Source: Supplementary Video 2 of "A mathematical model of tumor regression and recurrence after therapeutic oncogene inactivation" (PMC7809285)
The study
The authors build a mathematical model of the growth, regression and recurrence of a MYC-driven mouse T-cell acute lymphoblastic leukaemia (T-ALL) when MYC is switched off, and use it to test whether transferred natural killer (NK) cells change these dynamics.

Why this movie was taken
To view NK cells and leukaemia cells together in a live mouse, alongside whole-body tumour measurements. Immune-deficient NSG mice received 1 million NK cells from mCherry transgenic mice (red); 3 days later, 2 million GFP-labelled T-ALL cells (line 4188, green) were placed under the skin in a dorsal skinfold chamber. Imaging was 4 days after that, by multiphoton microscopy with a 10x water objective. No doxycycline (which switches MYC off) is mentioned for this experiment. Single panel, both colours overlaid. The caption gives only the video number; from file order and the frames it is probably the time-lapse rather than the 3D view. Frame interval, duration and scale are not stated, and no clock or scale bar is visible.

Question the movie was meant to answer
How do NK cells and leukaemia cells behave relative to each other in the living tumour site over time?

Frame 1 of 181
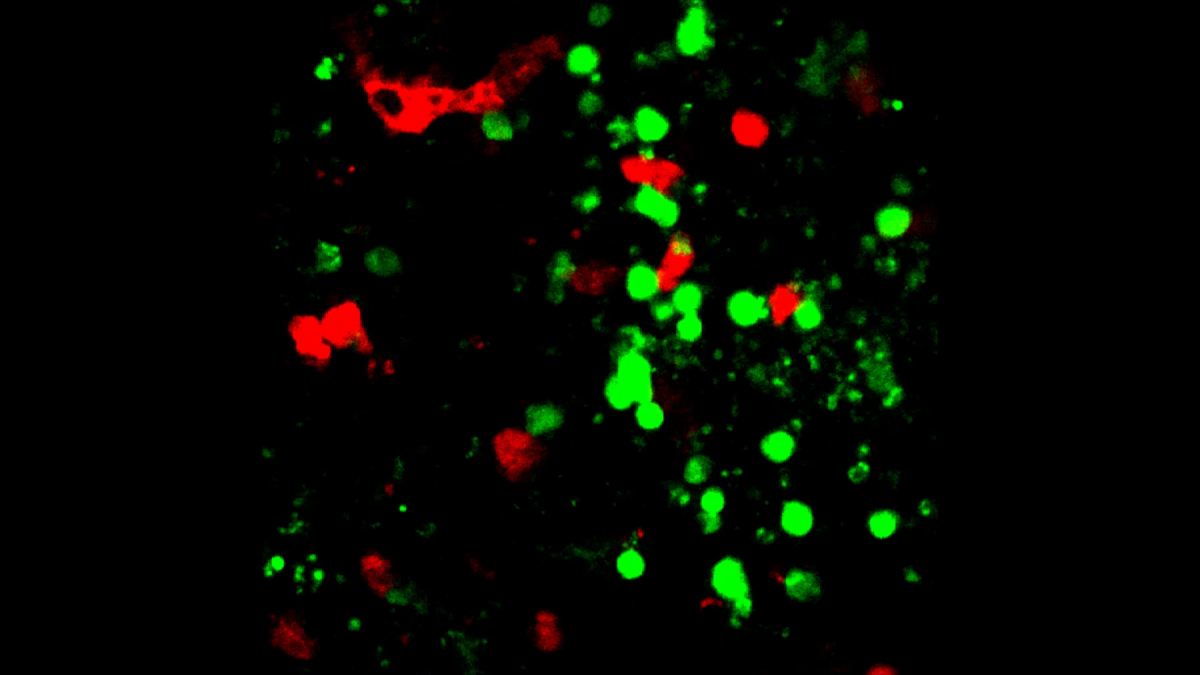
This is a young T-ALL graft under the skin of an NSG mouse, which has no T, B or functional NK cells of its own, so the transferred mCherry cells supply the NK compartment. With no doxycycline mentioned, MYC is presumably still on and driving the GFP-labelled leukaemia cells to grow and divide. NK cells are known from other work to crawl through tissue, touch targets, weigh activating against inhibitory signals, and kill by releasing perforin and granzymes across a tight synapse. The movie asks whether they do this here.

Four days after implantation, the leukaemia is still scattered single cells and small clusters, many round and brightly GFP-filled, so probably intact. Among them lie many smaller GFP-positive pieces, probably blebs and remnants of dying cells, though what killed them is unknown. Several mCherry cells already abut leukaemia cells, and one sits wedged between two, but contact alone does not show killing. One elongated mCherry cell has GFP signal at one end, which could be swallowed or nibbled tumour material, or simply cells overlapping in depth. A much larger, branched mCherry cell with a dark, vacuole-like hole looks more like a macrophage than an NK cell, so not every mCherry cell is necessarily NK.

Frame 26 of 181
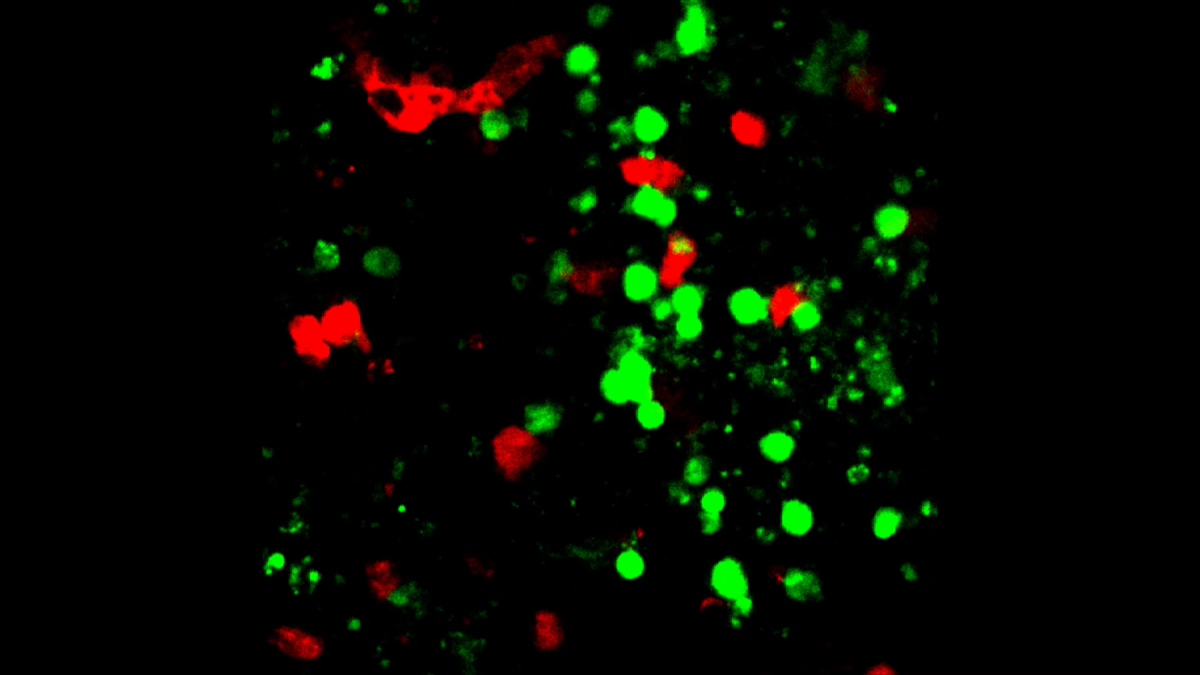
Most mCherry-cell contacts with leukaemia cells hold through this interval, with no visible killing: the contacted leukaemia cells neither fragment nor shrivel, although their GFP sits at the top of the display range, so a partial loss would be hidden. The cell wedged between two leukaemia cells stays put while its overlap with one of them thickens and its gap to the other nearly closes; the cell lying across the pair above it also stays. Such stable pairing could be prolonged target inspection, arrested synapses, or simply slow cells in crowded tissue. Without a frame interval, the movie cannot yet separate these.

One contact does loosen. The elongated mCherry cell carrying GFP signal pulls in the tip that touched a round leukaemia cell, opening a narrow gap, probably through actomyosin retraction. In a companion recording of this field, apparently taken earlier, the same cell squeezed out between two leukaemia cells, so this tip is probably its trailing end. The leukaemia cell remains round and bright. The GFP patch stays at the opposite end, which barely moves, so uptake and overlap in depth both remain possible.

Away from the main leukaemia clusters, one mCherry cell becomes more compact and starts to crawl. The large branched cell stays anchored and macrophage-like. Host cells carry no mCherry gene, so it would be a donor myeloid cell that came with the NK cells, or a host phagocyte that is autofluorescent or has eaten donor material.

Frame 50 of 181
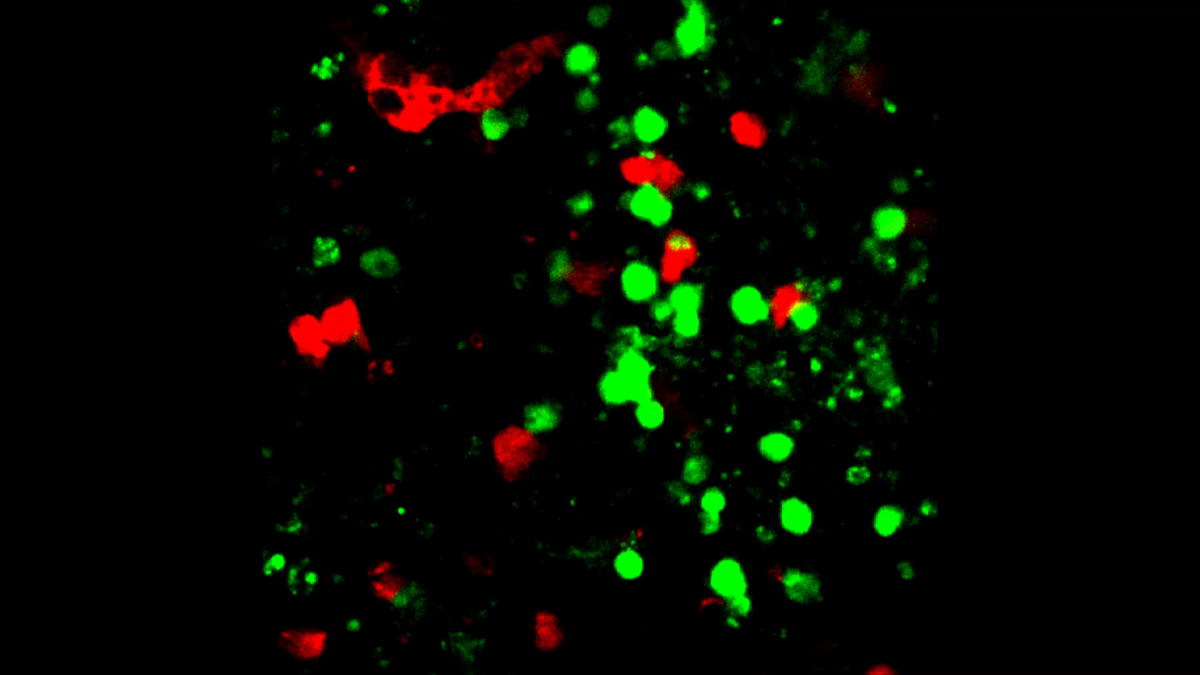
The NK-like cells at the leukaemia clusters remain in slow, long-lasting contact, mostly reshaping where they sit. The mCherry cell wedged between two leukaemia cells now fits more closely around one of them, and the overlap of signals along their border, already present at the first frame, thickens into a clear crescent about twice its starting area. This could be the membrane spreading over its target, as in synapse formation, or one cell sliding over the other in depth. Both leukaemia neighbours stay bright and whole, so there is still no visible killing.

The elongated mCherry cell stays detached from the leukaemia cell below and becomes shorter and broader. Its GFP patch stays at the far end, now more clearly rimmed by mCherry, which fits swallowed material but also a remnant lying just above or below the cell.

Away from the main clusters, the mCherry cell that had become compact crawls on and brightens, so it is probably also rising into the imaged plane. Nearby, a small GFP-positive body resolves into separate beads and a dimmer leukaemia cell shows a darker centre, neither with a visible mCherry partner. The beading could be contact-independent fragmentation, but a small focus shift could produce both changes.

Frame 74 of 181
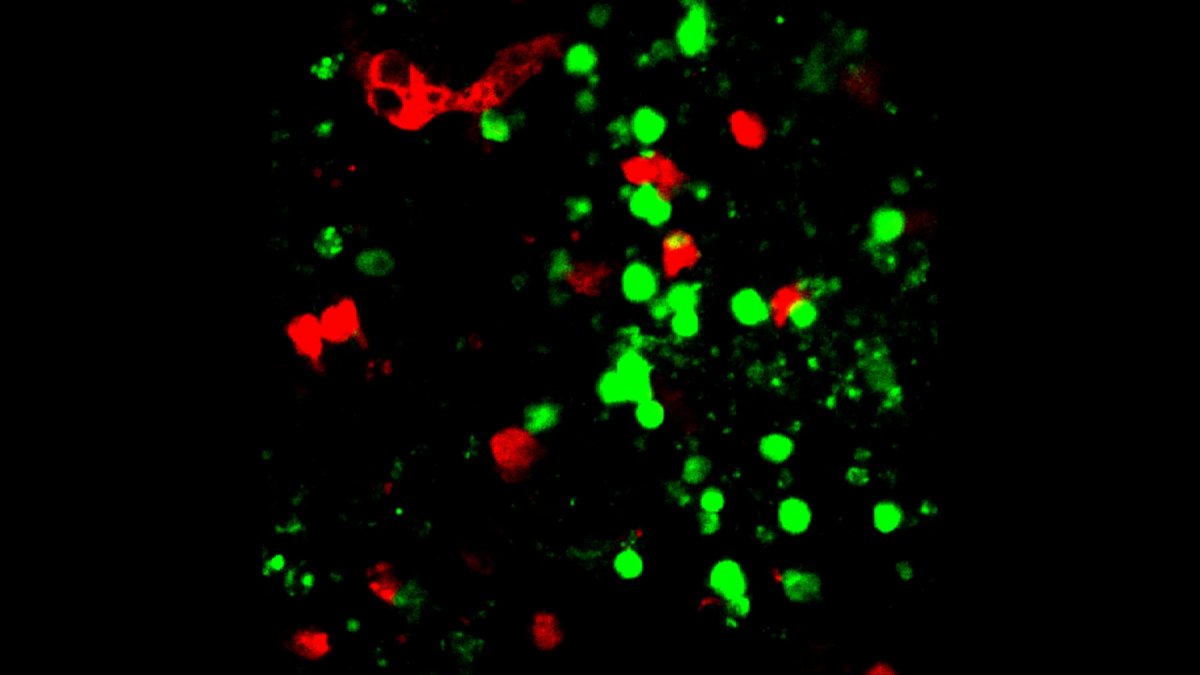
The most active cell now is the large, macrophage-like mCherry cell, which remodels its membrane without moving. A pocket at its outer end that was open at the last note becomes ringed by a thin mCherry rim, beside the older vacuole-like hole. This gradual closure could be a large fluid- or cargo-filled vacuole being enclosed, as in macropinocytosis or phagocytosis, or a drift in focus. The space holds no visible GFP, so it gives no evidence that leukaemia material was swallowed.

The NK-like cells still reshape locally. The one lying across the leukaemia pair spreads a lobe farther over its lower neighbour, which remains bright. The GFP-carrying cell broadens and draws its lower end farther from the leukaemia cells, but its GFP patch slides toward one flank instead of travelling with the cell body, which weakens the idea of cargo held inside.

At the tissue edge, another mCherry cell gathers its body against a dim GFP-positive leukaemia cell or remnant, leaving ragged extensions behind it, so here a contact is tightening. The dim leukaemia cell beyond the clusters begins to shift toward the beaded body, and its darker centre fades, a change that probably reflects focus more than injury. The beaded body stays together as its beads rearrange. No killing is visible.

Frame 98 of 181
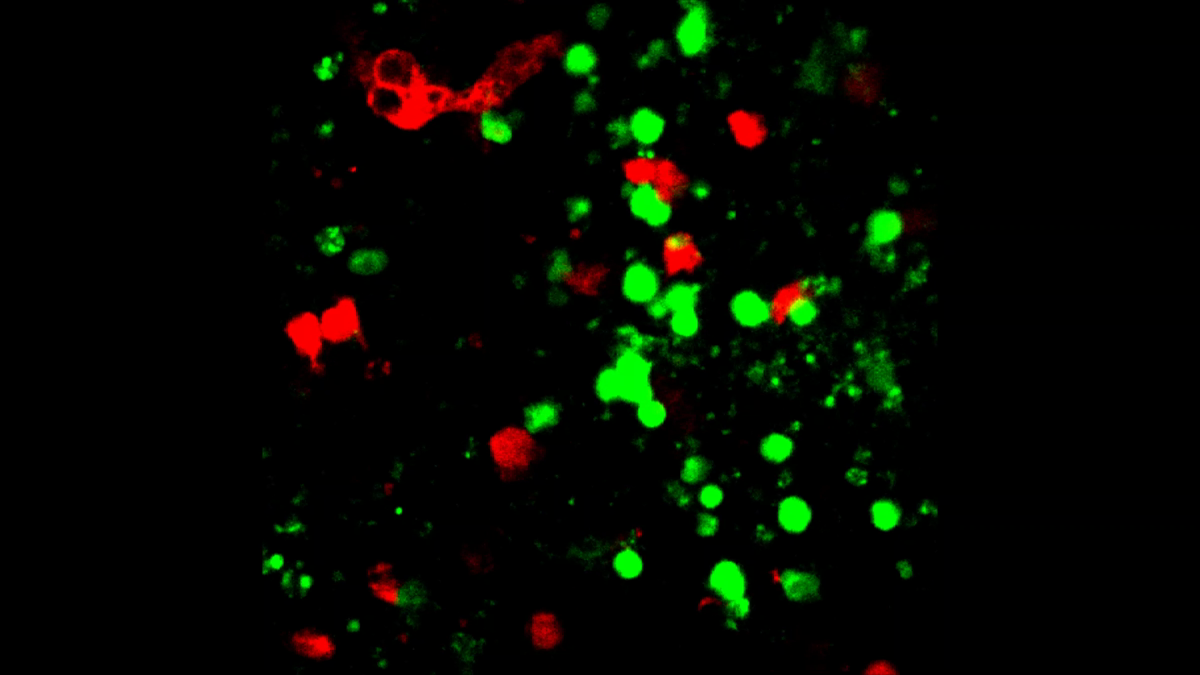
The macrophage-like mCherry cell finishes shaping its new compartment: the irregular pocket closed off at the last note rounds into a smooth, thin-rimmed ring while the cell stays anchored. Gradual rounding fits a sealed vacuole under fluid pressure, but faint mCherry shows across this space, unlike the dark core of the older hole. A thin sheet of cell probably lies over or under it, so a cup or dome-shaped ruffle fits too. The lumen still holds no visible GFP.

The NK-like cells in the clusters keep remodelling without travelling. The GFP-carrying cell's pointed lower end spreads into a broad, cornered base, probably through actin protrusion, while the patch stays at its opposite pole. The wedged cell keeps its overlap crescent, and both its leukaemia neighbours stay bright and whole. The mCherry body touching the leukaemia pair now shows a clear cleft between two lobes, so it may be two adjoining cells rather than one spreading, as I described it.

Elsewhere, a round leukaemia cell and a dimmer GFP body beside it separate with no mCherry cell in contact, perhaps a loosened neighbour or remnant. The dim leukaemia cell keeps creeping toward the beaded body. There is still no visible killing.

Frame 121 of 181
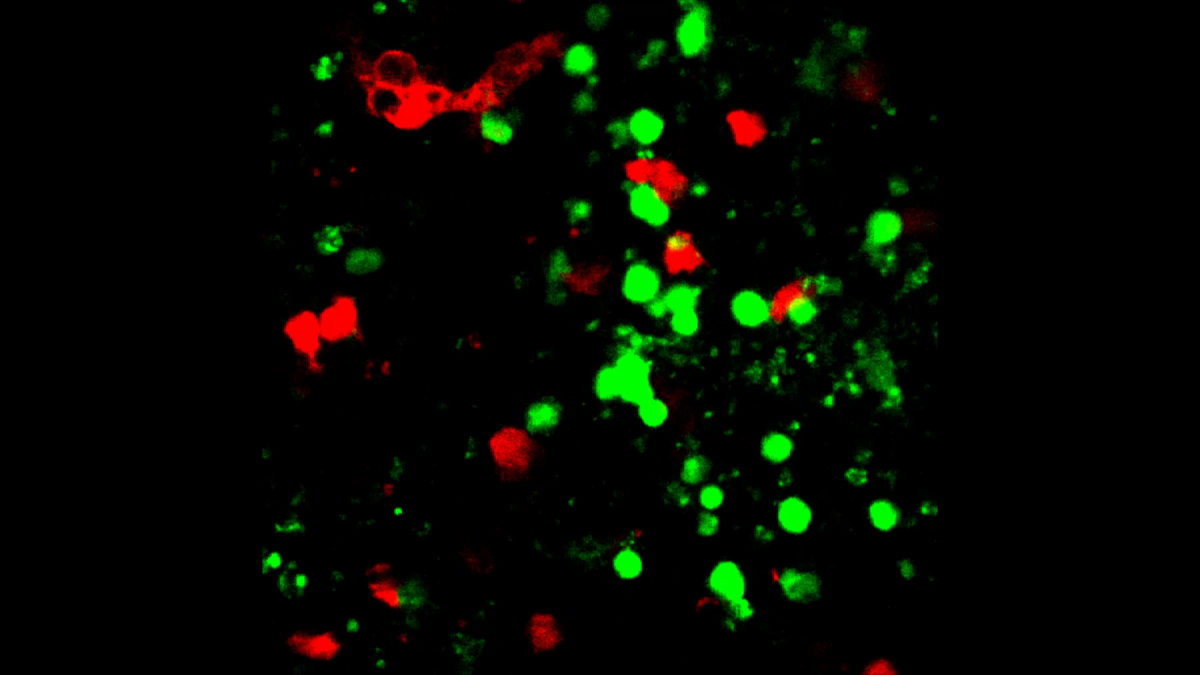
The NK-like cells in the clusters keep reshaping their edges without moving off, so this graft still looks like slow surveillance or stalled contact rather than serial killing. The GFP-carrying cell redirects its protrusion: its broad base gathers into a pointed tip on the side away from the nearest round leukaemia cell, probably by local actin growth with retraction elsewhere. Its GFP patch stays at the opposite pole but now lies well toward one flank, having drifted across the cell since the start. That fits a body outside the cell, overlapping in depth, at least as well as swallowed cargo.

The wedged cell stretches into a longer arc over the same neighbour and keeps its overlap crescent. That neighbour stays round and bright, so neither sustained contact nor spreading has led to visible death. Far from the main clusters, another mCherry cell draws out into a tapered shape, consistent with slow crawling.

The macrophage-like cell's new ring keeps its size and shape, with faint mCherry still showing across it and no visible GFP inside, so a vacuole and a thin-walled cup both remain possible.

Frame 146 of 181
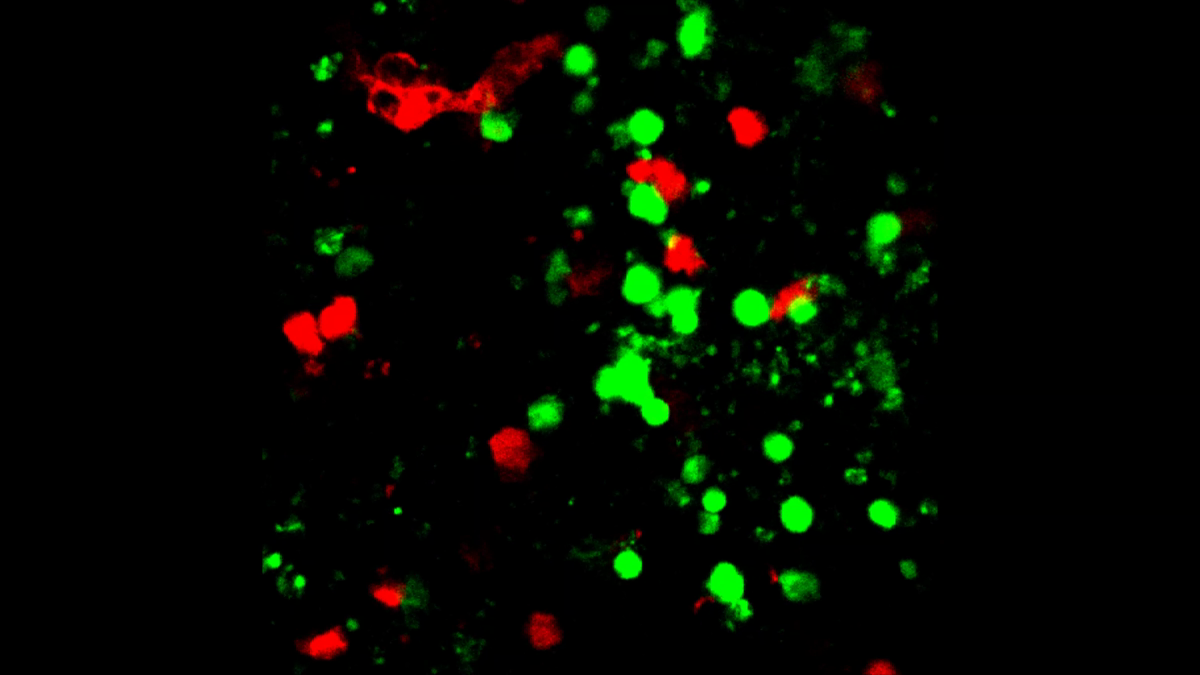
The cell carrying GFP signal now looks less like one that has swallowed tumour material. Its patch, which had been sliding toward one flank, comes out abruptly at the cell's edge: GFP projects beyond the mCherry border and the overlap roughly halves. Surface-attached debris or a remnant at another depth now fits better than sealed cargo, although release of material is not excluded.

The macrophage-like cell's ring also loses its complete outline, its rim fading on the side away from the cell's outer end. Beside the free edge, a tiny GFP-positive particle brightens without moving. The compartment may be reopening as a cup near this debris, or both changes may come from a small shift in focus.

Away from the clusters, mCherry cells do move. One crawls about a fifth of its length and draws in its tail, ending beside a small GFP-positive body. One of a pair also draws in its tail, leaving a small mCherry piece apparently detached, probably rear retraction. The cell pressed against a dim GFP-positive body becomes compact as its ragged extensions disappear.

The dim leukaemia cell drifts close to the beaded body without mCherry contact, and the round leukaemia cell that had parted from a dimmer body comes back toward it. The wedged cell's leukaemia neighbours remain bright and whole, so there is still no visible killing.

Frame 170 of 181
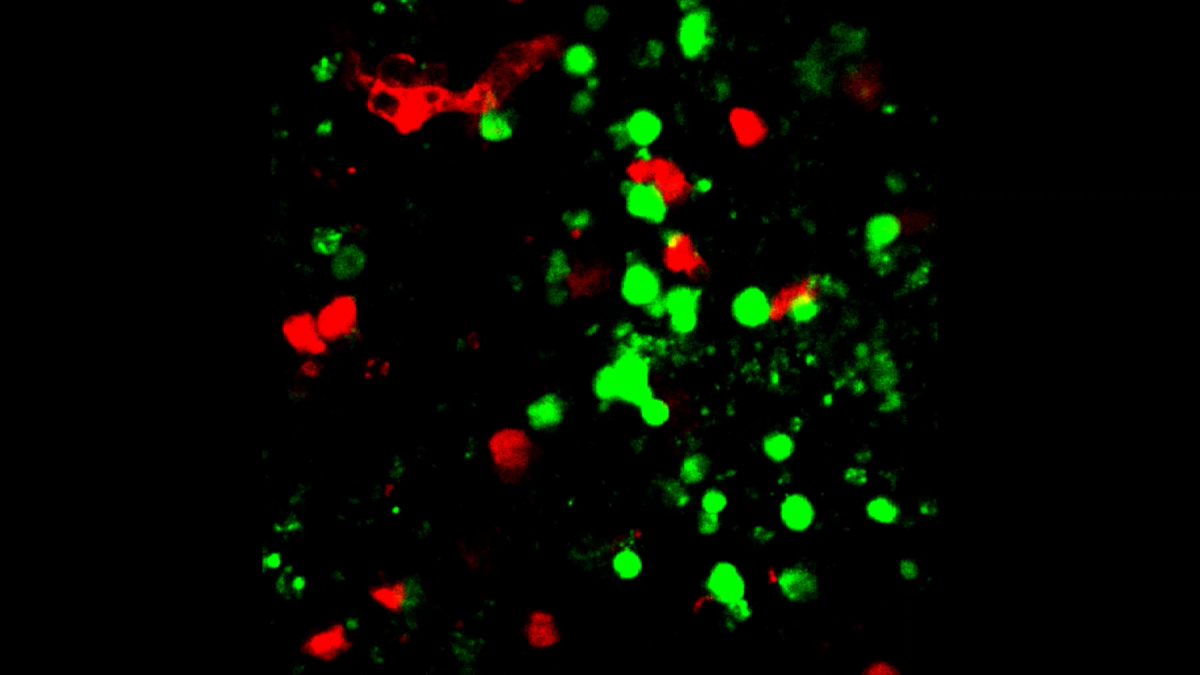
The mCherry cells in the clusters keep probing from anchored positions, and the leukaemia cells they touch survive. The GFP-carrying cell pushes its trailing corner into a longer, thinner tip away from its patch, probably by local actin growth. More of the patch overlaps mCherry again, though much of it still lies outside the cell, so the shift to the edge at the last note was not steady loss of cargo; a surface-held remnant, internal material and overlap in depth all remain possible.

The macrophage-like cell's outer ring stays incomplete, with the GFP-positive particle still beside its free edge, and a faint mCherry veil now lies next to it, perhaps a membrane ruffle or part of the cell entering focus. This further weakens my earlier reading of a sealed vacuole. At the cell's other process, GFP signal from the adjacent leukaemia cell increasingly overlaps mCherry, through closer contact, uptake or overlap in depth.

Elsewhere, one isolated mCherry cell smooths into a teardrop, and the cell that had been crawling stops beside the small GFP-positive body. The dim leukaemia cell moves closer to the beaded body and regains a darker centre, a reversible change more consistent with focus than death. The wedged cell's neighbours remain bright, with no visible killing.

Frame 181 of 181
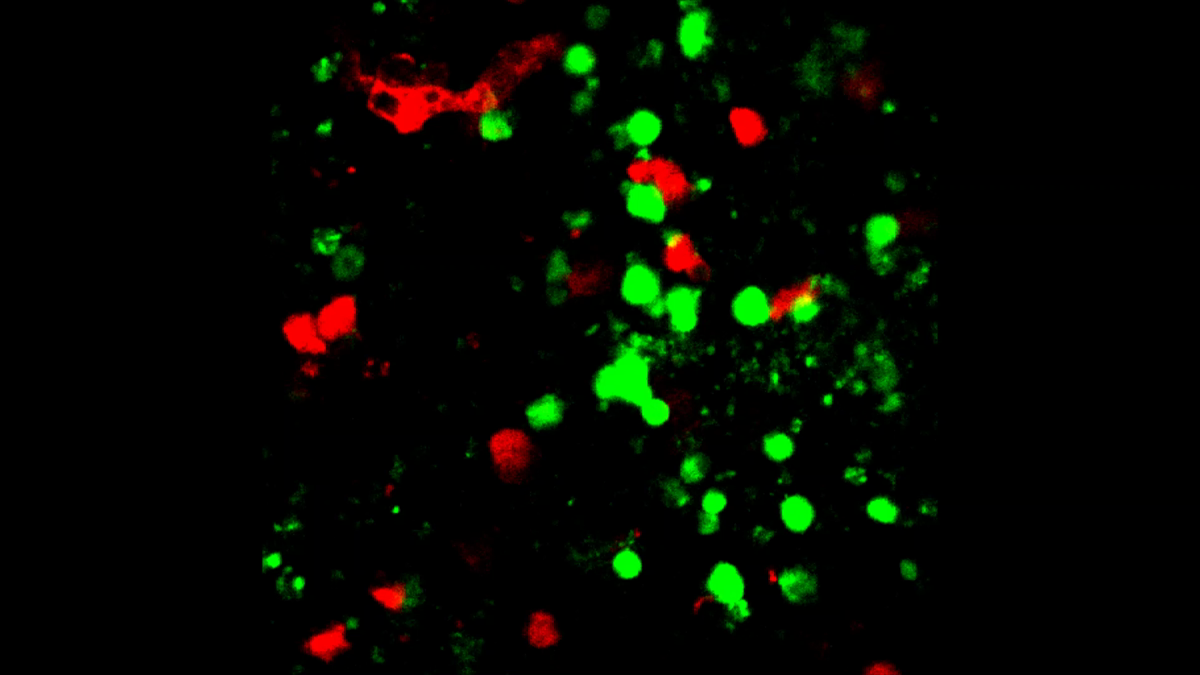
The GFP-carrying mCherry cell keeps remodelling its far end while its body and GFP patch stay put. The thin tip from the last note broadens into a blunt, faintly rimmed lobe with a dark centre. This is probably a membrane ruffle or cup curling over, or a bleb; a vacuole or a thin edge passing through focus could look similar.

The macrophage-like cell's outer ring stays incomplete, while the GFP overlap on its process beside a leukaemia cell grows a little more; that leukaemia cell stays bright. The wedged cell keeps its overlap, and its leukaemia neighbours remain bright and whole. Across the movie, mCherry cells in the clusters mostly hold and reshape contacts, while one away from them crawled nearly its own length before stopping, with no visible killing. That fits slow surveillance or inefficient synapses, but without a known duration it cannot exclude slower killing, or killing before imaging that left some of the GFP debris.

